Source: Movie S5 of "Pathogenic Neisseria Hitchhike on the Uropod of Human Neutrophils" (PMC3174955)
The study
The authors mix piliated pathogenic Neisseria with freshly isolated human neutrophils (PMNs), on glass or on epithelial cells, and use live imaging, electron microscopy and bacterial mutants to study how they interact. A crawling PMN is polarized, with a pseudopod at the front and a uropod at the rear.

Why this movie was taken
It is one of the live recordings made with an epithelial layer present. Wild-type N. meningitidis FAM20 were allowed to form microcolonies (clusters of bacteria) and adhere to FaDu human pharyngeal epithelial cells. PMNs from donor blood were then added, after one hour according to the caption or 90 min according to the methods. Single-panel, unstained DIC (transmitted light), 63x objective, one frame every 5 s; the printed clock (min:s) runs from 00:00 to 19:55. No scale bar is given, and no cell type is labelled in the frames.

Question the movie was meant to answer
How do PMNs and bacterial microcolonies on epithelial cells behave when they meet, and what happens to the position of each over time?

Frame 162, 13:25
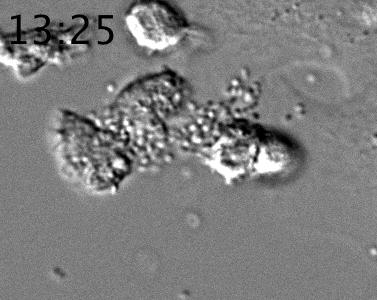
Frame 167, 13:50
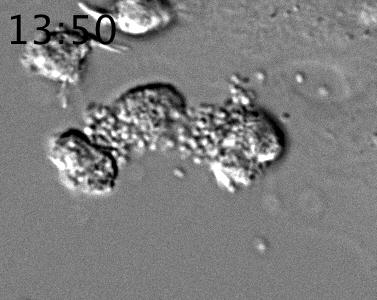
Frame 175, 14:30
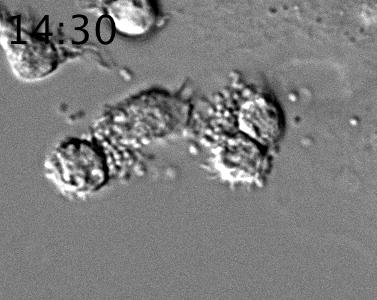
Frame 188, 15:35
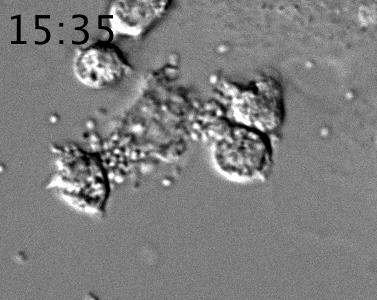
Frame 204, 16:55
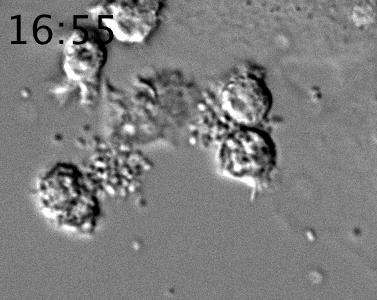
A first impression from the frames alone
The microcolony parts and relinks repeatedly, like a self-healing viscoelastic tether between host cells. A gap present at 13:30 fills by 13:45. The band stretches by 18:20, breaks just after 19:00, shortens on the bound side, and a thin chain closes the gap by 19:50 after a clear break at 19:45. Retractile, renewable type IV pili are an established basis for microcolony cohesion, but pili are not visible and cell movement could close the gaps. The focus change at 19:30-19:35 complicates only the start of the last event. Shortening after the break hints at stored tension, so these natural tugs could serve as force tests on a live colony.

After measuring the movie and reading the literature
Thinned bacterial bridges between host cells join again
In two movies, a clump of meningococci stretched between host cells visibly parted once and was linked again within about half a minute by a thin string of bacteria; in the main movie this happened without the white blood cells lastingly coming closer, but the cause was not tested.

The decisive tests are missing: no retraction mutant under pull, no labelled pili, no z-stack. What follows is what happens, not proof of why.

Meningococci in a microcolony hold to each other and to host cells by pili. Here a colony carried by one neutrophil becomes shared among several. The first reader saw the bridge part and relink twice; one of those two events holds up.

In the late event bacteria form an unbroken path between left and middle neutrophils in 26 of 26 frames up to 19:05. A gap several cocci wide opens at 19:10, and at 19:50 a narrow chain crosses it. In between, the gap narrows and reopens at least twice: repeated reaching, not one snap. The bound fragment shortens right after the break but lengthens again one frame later, which speaks against simple elastic recoil. The compact masses are 56 px apart at 19:40 and 51 px at 19:55, so lasting approach does not explain the link; but they dip to 41 px at the closing frame, so cell movement may help. Drifting cocci never came near bridging a similar span in 61 frames. A refocus falls inside the event, with a gap visible before and after it.

The 13:30 event is no more than flicker beside the middle neutrophil.

One further episode bears on cause. At the colony's free end a loosely joined cluster is drawn inward by about 50 px in three frames, while the neutrophil's rim, the background and the focus stay still. Pulling within the colony fits best. The cluster was never lastingly separate, so this is not a second relinking.

Movie S6 shows one similar event: the largest hop rises from 5-8 to 8-13 px for six frames and falls to 7 when cocci cross again. The effect is small at the loosest threshold. S4 and S1 show no stretched bridge and cannot serve as negatives.

The likeliest cause is pilus activity among cocci. In gonococcal mergers retracting pili pull colonies together within seconds, which makes relinking expected. Pili too thin to see may have spanned the gaps throughout; then this is thinning and recompaction. 'Viscoelastic' and 'stored tension' are not measured.

The paper reports that parts of colonies dissociate, that trapping is transient and that several neutrophils may cooperate. It seems to end Fig 8B on the relinked chain without showing the break. Its delta-pilT strain was tested only for uropod binding and would be the natural next comparison. What is new is narrow: parting and relinking while neutrophils pull.

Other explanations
1. Cell movement closes the gap. For: compact-mass gap dips 55 to 41 px at closing frame 239; the middle cell's ruffling edge and its cocci may carry bacteria into the gap at 238. Against: mass gap back to 51 at 240 with the link kept; satellite returns while the rim is still. Sole cause about 0.12, contributing about 0.45.
2. Chain out of focus throughout. For: refocus at 235-236, single plane. Against: gap before and after the refocus; connected in 26 of 26 frames before 231 at the middle threshold. About 0.12 for the late event. The 13:30 event is probably overlap or focus at the cell edge.
3. Chance line-up of drifting cocci. Against: open-field hop at least 31 px in 61 of 61 frames. Under 0.03.
4. Gap always spanned by pili too thin to see, several microns long: thinning and recompaction, not rupture and healing. Not excluded, about 0.45; overlaps with the best explanation. The satellite's frame-to-frame reconnection favours this.
5. Host membrane tethers or filopodia hold the cocci. Host protrusions are known to enter meningococcal colonies. None seen in the gap; about 0.1.

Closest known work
NEAREST, opened (passages): PMC6224386, DIC of gonococcal microcolony mergers: a first phase of seconds in which retracting pili pull colonies together, then bridge closure over minutes, with a viscoelastic bulk. Same: fast pull-in and bridge growth. Differs: N. gonorrhoeae, free colonies, no host cell pulling, no prior tearing.
PMC8132470, opened (passages): simulated merger, bridge closes in seconds by pili. In silico.
PMC5142622, opened (passages): gonococcal colonies crawl together and fuse; weak pilT mutant defective. No tether, no neutrophil.
PMC2642725, opened (passages): meningococcal colony cohesion under shear with host protrusions. No relinking in passages read.
PMC4625442 and PMC8316345: search listing only. PMC2044525 (Higashi 2007): not in the open collection. Bonazzi 2018, remembered, not found, not tested.
LEFT AS NEW: parting and re-linking of a meningococcal colony while migrating neutrophils pull on it.

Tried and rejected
The 13:30 event failed the hop and the band-restricted column tests. The satellite was first read as a part-and-relink; that reading was dropped because its separation depends on threshold and flips between frames. Automated cell-rim distances merged dense colony with the cell and gave almost no values before 230, so only compact-mass distances are used. The S5 texture mask does not suit S6, so bright-bead detection was used there. Micrometres, force and relaxation time were not attempted: no scale bar, one sample per 5 s.

